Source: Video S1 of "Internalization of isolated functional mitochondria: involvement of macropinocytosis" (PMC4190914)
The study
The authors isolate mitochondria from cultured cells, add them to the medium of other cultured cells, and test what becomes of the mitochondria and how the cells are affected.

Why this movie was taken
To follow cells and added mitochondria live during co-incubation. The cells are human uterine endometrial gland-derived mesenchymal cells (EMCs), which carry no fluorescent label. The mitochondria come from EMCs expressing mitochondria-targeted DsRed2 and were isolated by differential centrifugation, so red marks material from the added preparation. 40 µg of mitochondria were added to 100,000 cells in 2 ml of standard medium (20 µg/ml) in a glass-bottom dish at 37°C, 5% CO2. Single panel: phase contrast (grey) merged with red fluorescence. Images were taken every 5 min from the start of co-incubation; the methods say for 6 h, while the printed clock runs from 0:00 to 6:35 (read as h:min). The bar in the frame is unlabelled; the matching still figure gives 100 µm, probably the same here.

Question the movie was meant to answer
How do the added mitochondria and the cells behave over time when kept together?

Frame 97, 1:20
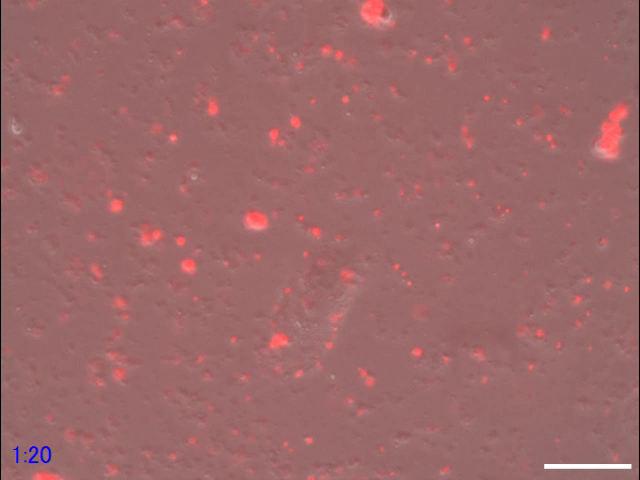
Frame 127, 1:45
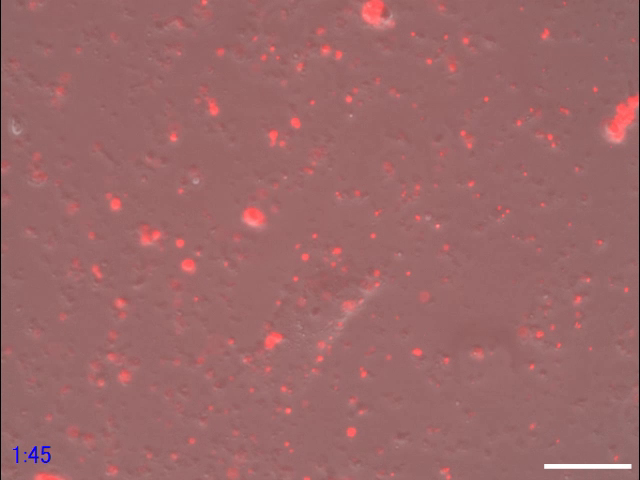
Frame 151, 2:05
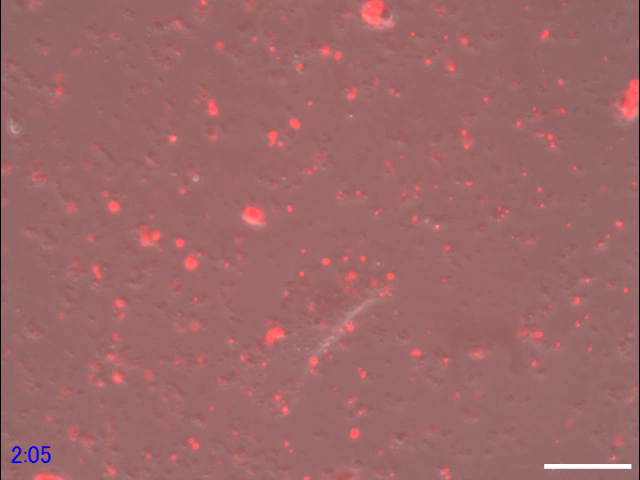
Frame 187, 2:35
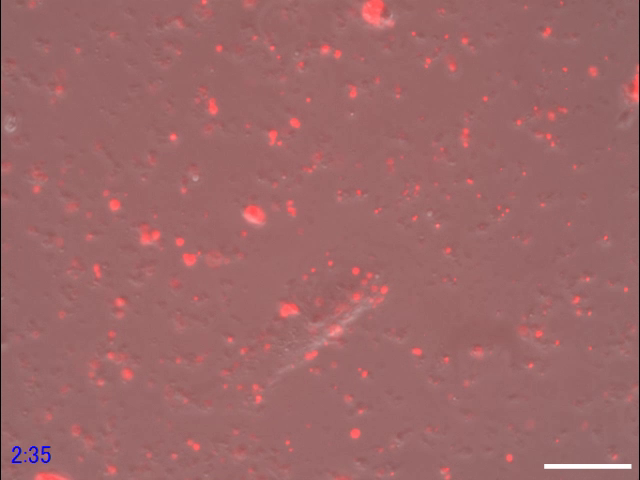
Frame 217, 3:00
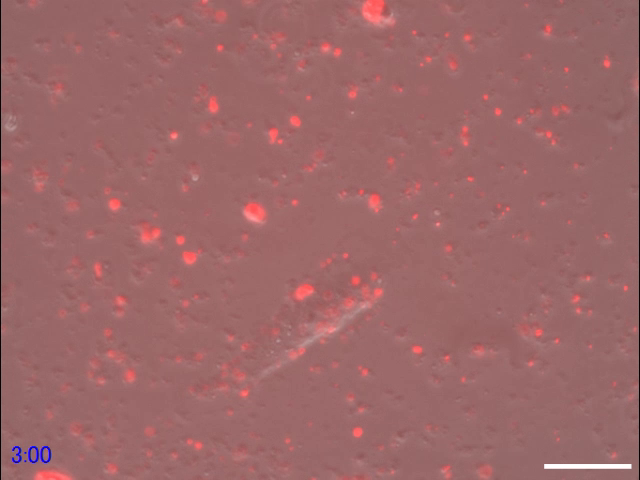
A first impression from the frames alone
The cell clears a zone of dish of all particles, and the zone does not refill. Seen: the area beyond the upper margin carries labelled and unlabelled granules at about 1:15, is nearly bare by 2:15, and remains sparse to the end while distant dish stays littered. Inference: an unseen thin sheet gathers material without regard to label. Persistent bareness means either that fine material had almost stopped settling by about 2 h or that the sheet keeps sweeping. Either changes the effective dose per cell: a cell may collect from an area much larger than its visible footprint.

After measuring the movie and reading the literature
Cell sweeps settled debris off a nearby patch
In one filmed cell, settled red particles beside one margin were pulled inward over about an hour, leaving a clean patch of dish that stayed mostly clean while little new material was landing anywhere.

What cannot be tested comes first: the membrane is unlabelled, there are no inert beads, no cell-free dish and no second movie. Everything below is one cell and one patch.

Beside the upper margin of this spreading mesenchymal cell, a patch of about 7,050 um2 lost particles between 60-80 and 130-175 min: dark granules 1.2 to 0.2 per frame, red spots 3.6 to 1.4. None of 400 windows elsewhere was as empty later, and the fall holds at three detection thresholds. The patch was outlined after seeing the movie, so these ranks are optimistic. The movement is separate evidence: of 9 long-moving tracks that began outside the visible outline, 8 ended nearer the cell, at up to about 1.5 um/min, while 3 of 232 distant tracks moved as far. One clump began to move about 40 um outside the visible margin.

Several measurements narrow the claim. Density plotted against distance shows no halo round the cell; the clearing is on one side. All 8 incoming outside tracks were red, and unlabelled granules were already scarce in the patch at 60-80 min, so 'all particles, regardless of label' is not supported. The patch is about half the cell's hand-drawn footprint, not much larger. The cell itself moves back over the right part from about 220-270 min. In the left 4,700 um2, counts climb back to their early level by the end, but from spots on the patch edge and from the cell edge; its interior remains clear.

Why it stays clear: landings on distant dish fell about four- to six-fold, so only 3.0 were expected in the bare part over 65-365 min, and 3 were seen, though all red. No motion is visible there. Slowed settling is enough; such small numbers cannot exclude some continued sweeping.

The likely cause is ordinary phagokinetic clearing by a thin margin or processes with inward actin-driven transport. That mechanism is inferred. Filopodia or strands between clumps are possible contacts, and transport is slower than published bead flow (2.8 um/min).

The source paper says that cells engulf mitochondria attached to their surfaces and that actin inhibition lowers uptake, but the parts read do not mention cleared dish; its Fig. 4 appears to show another cell. Clearing of settled particles by moving cells is well known, most closely in PMC5691206, also checks. What remains new is the cargo, in one cell.

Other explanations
1. Medium flow or dish-wide loss: against, 3 of 232 distant tracks move and distant density holds or rises. About 2%.
2. Focus or detection loss: early frames shift and defocus; against, the fall holds at three thresholds, distant counts hold on the same frames, and particles are seen moving. About 2%.
3. Filopodia, retraction fibres or a strand linking clumps instead of a sheet: for, a dark strand joins clumps at 75 min and there is no halo all round; against, several particles come in along a front. About 35% as the contact structure; it leaves the clearing intact.
4. Patch partly never littered, picked by eye: for, few unlabelled granules early, 24% of windows were as sparse early as the bare part, no halo; against, red spots fell from 3.6 to 1.4 with movement seen. Explains most of the apparent loss of unlabelled granules, about 50% for that part; about 15% for the whole.
5. Continued invisible sweeping: for, 0 dark landings against 1.65 expected; against, 3 red landings against 1.34 expected, and no visible motion at 140-180 min. About 15%.

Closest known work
Nearest: PMC5691206 (opened, passages): cells clear substrates coated with microparticles, and it states from earlier work that single migrating cells 'vacuum-clean' sedimented nanoparticles with the leading edge and leave a particle-free trail. Same phenomenon; differs in particle and cell type. Left as new: only the cargo (isolated mitochondria preparation), in one cell.
PMC2195451 (opened, passages): phagokinetic-track assay, motile cells clear beads along their paths; cites Albrecht-Buehler 1977. PMC10937934 (opened, passages): fibroblasts find dish-bound microdiamonds with protrusions, then take them up by lamellipodia; selective, inert cargo. PMC5299216 (opened, passages): surface beads carried by retrograde flow at 46.6 nm/s. PMC5634993 (opened, passages): membrane ruffles interact with added mitochondria; no dish clearing in those passages.

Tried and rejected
Density against distance (the first reader's own proposed check) gave no consistent halo. An earlier count of 21 of 22 inward tracks was a miscount: there are 21 movers, of which 12 began on or beside the cell. Raw new-track landing rates were inflated by broken tracks; a strict criterion removed the apparent deficit. Label-blind transport: all five unlabelled movers lay on average 3-11 px from a red spot and none outside the outline moved in, so not supported. Continued sweeping: not seen in a frame-difference map that does show the moving cell. A collection area much larger than the footprint: not supported.

